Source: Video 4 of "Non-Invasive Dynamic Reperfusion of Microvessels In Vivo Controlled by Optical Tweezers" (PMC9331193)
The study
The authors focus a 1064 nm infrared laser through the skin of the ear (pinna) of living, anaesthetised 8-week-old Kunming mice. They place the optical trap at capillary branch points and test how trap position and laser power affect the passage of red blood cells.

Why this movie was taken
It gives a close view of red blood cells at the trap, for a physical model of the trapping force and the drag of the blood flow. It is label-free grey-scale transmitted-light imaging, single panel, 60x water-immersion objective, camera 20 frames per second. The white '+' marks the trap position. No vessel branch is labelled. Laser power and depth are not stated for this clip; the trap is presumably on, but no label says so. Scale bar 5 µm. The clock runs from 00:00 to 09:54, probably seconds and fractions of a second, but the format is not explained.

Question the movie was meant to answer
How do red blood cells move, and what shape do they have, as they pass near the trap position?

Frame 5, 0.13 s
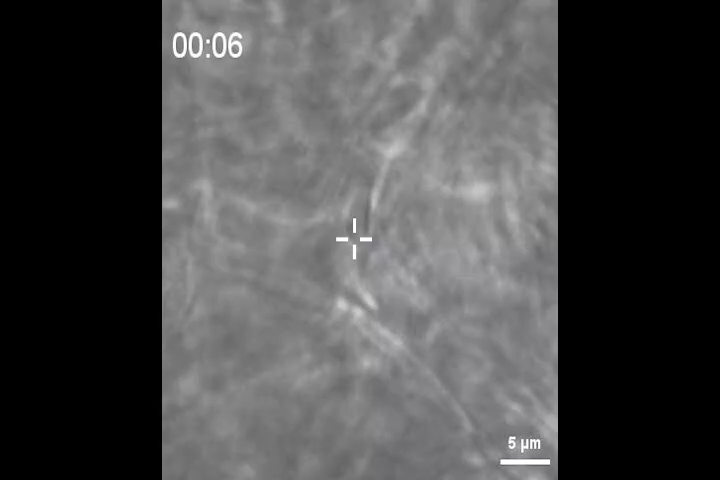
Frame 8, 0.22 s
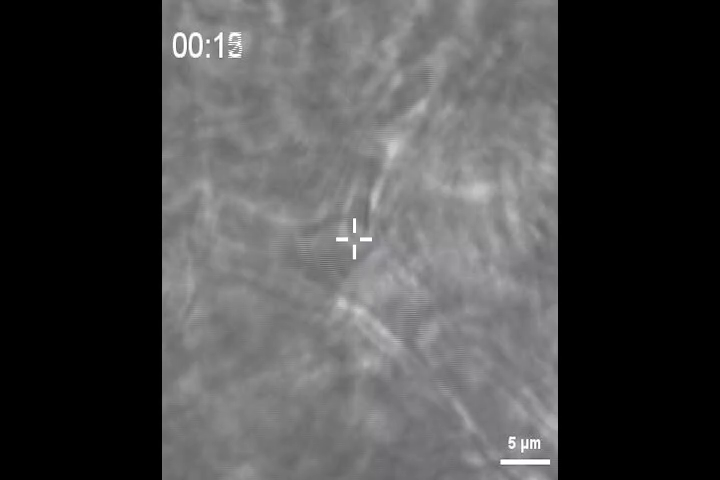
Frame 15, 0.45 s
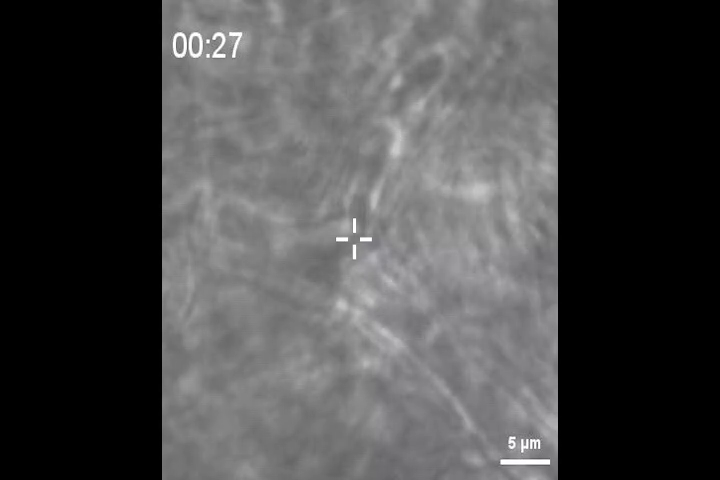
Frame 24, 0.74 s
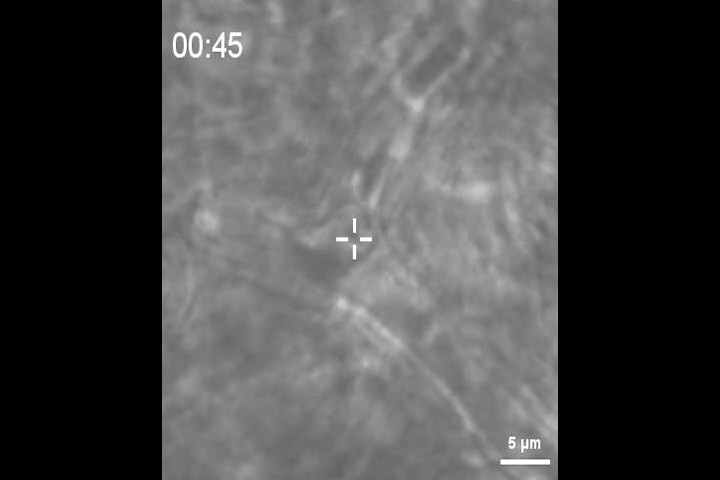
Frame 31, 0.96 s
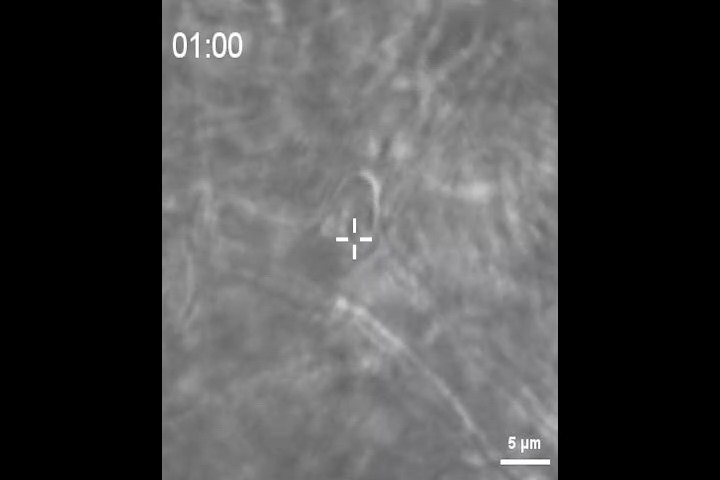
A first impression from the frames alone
Route follows whether the neck entrance is occupied. Seen: three cells (00:12, 08:45, 09:36) left by the side branch, each while another cell sat at the neck entrance. Cells that entered the neck did so when it was empty or just clearing (00:39, 02:24, 05:27, 09:15). Inference: a retained cell acts as a temporary valve, by hydraulic resistance, by steric blocking of the mouth, or by already filling the optical focus so that followers feel little pull. The last mechanism is specific to a trap and separable from the first two. Cells are also known to linger and sort at forks without a trap.

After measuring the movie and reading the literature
A held red cell may send followers elsewhere
In one ten-second clip of a mouse ear capillary fork, all three red cells that took the side branch did so while another cell sat at the laser spot in the other branch, but two of the four that took the other branch also arrived while it was occupied, so this is weak evidence for a blocking effect that is already known.

The test that matters, laser on against off at this fork with many passages, cannot be run: there is one clip, with seven cells. The form that could be run, occupancy on arrival against route, does not reach significance (p = 0.29).

Cells arrive from the lower right and leave by a side branch to the left or by a narrow neck whose mouth lies at the laser cross. Subtracting the background makes each cell clear. Three of seven leave left (A, E, G) and four enter the neck (B, C, D, F). The first reader's routes are right: in 3 of 3 side-branch cases another cell's rear was at the cross, and 4 of 4 neck cells entered after it cleared.

The rule is weaker than it looks. A single-file mouth cannot be entered while plugged, so scoring at entry is nearly circular. At arrival, five cells met an occupied neck; three went left, but B and F stayed at the cross and entered the neck once it cleared. What separates all seven is the time to clearing: 0-0.33 s for neck cells, 0.47 s or more for side-branch cells. That was noticed afterwards, by eye, and A/B and E/F are close pairs.

Mechanical plugging is the likeliest reading, at about 60%; chance is the main rival. A hydraulic part is not supported. Speed in the feed vessel does not follow occupancy: the cell meeting an empty neck ran at 41 um/s, while cells running with the mouth occupied for all or much of the time ran at 33, 44 and 47. The idea that a filled focus no longer pulls is disfavoured by one small particle that stopped at the occupied cross and by B and F staying there, but wedging could explain these. Release by the newcomer fits two of four releases.

The other movies do not repeat it. In Video 2, at a wider fork, the entrance is never empty and cells still enter. The laser-off clips show that other fork and no retained cell.

The source paper already says trapped cells clog the Branch III entrance and stop others, and plots the Branch III share falling at high power. Figs 1 and 3 were read by caption only. Outside it, a red cell entering a fine zebrafish vessel lowers the chance of the next entering for about 0.3 s, lingering cells are said to block daughter vessels, and trapped red cells have served as a flow switch. What is left as new is a hint that one laser-held cell does the same.

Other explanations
(1) Chance mixture of routes, about 30%. For: p = 0.29; 4 of 7 (57%) to the neck is within the 37-66% that Fig. 5B gives with the laser (45% without) at a fork of the same layout. Against: clearing-time order, post hoc.
(2) Filled optical focus (followers feel little pull), about 10% as main cause. For: A, E and G passed the cross and left; A's rear lingered at the cross until about f18 and it still left, so holding alone did not decide. Against: one small particle stopped at the cross with D's rear there; B and F stayed at the occupied cross (2 of 5). Wedging could explain all three, so not excluded.
(3) Natural lingering without a trap: reported in untrapped flow. Against as sole cause: the rear rests at the cross. Cannot be tested without a laser-off clip of this fork.
(4) Pushing in pairs: A was followed by B, E by F. Against: G left with no close follower (1 of 3).
(5) Reverse causation, the newcomer triggers release: 2 of 4 releases (C0, D) came as a cell reached the trap; B's release at about f64 had C still some way up the feed vessel; C's at about f105 had no red cell near. Untested.

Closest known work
PMC5747476 (opened, matching passages; nearest): zebrafish trunk; a red cell entering a fine vessel lowers for about 0.3 s the chance of another entering it. Same: the follower is excluded by the cell ahead. Differs: no trap, fish, pressure feedback measured. Left as new here: only that a cell held at a laser spot may do the same, in 7 cells.
PMC11480766 (opened, matching passages): lingering red cells in tight vessels "can partially block the entry of a daughter vessel", and followers may be forced into the low-flow vessel. Differs: no laser.
PMC7375249 (opened, matching passages): several trapped red cells close a zebrafish branch and redirect flow, assembling in about 200 ms. Differs: deliberate multi-cell plug.
PMC7220926 (opened, matching passages): successive neutrophils take alternate branches (72% in vivo), raised hydraulic resistance being one cause. Differs: migrating cells.
PMC6750893 (opened, matching passages): model with a largest-pressure-force rule and cell jams at forks.
PMC13351919 (opened, matching passages): lingering in hamster vessels alters cell spacing.

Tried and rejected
Occupancy at arrival as a rule: p = 0.29. Strict "occupied means side branch": 2 of 5 against, and Video 2 against. Slower feed as a sign of a plugged outlet: withdrawn, because C and G ran fast with the mouth occupied. Bulging left as a sign of waiting: withdrawn, C and D do it too. Automated feed speed for A/B: discarded, the window mixed two cells (23.1 px/frame, r 0.94). Speeds printed in a check used a wrong scale; a check uses the measured 49-px bar and the movie clock. Kymograph counting in Videos 1-3: too crowded for per-cell routes. Droplet-junction search: nothing usable. One mistyped paper id returned nothing.

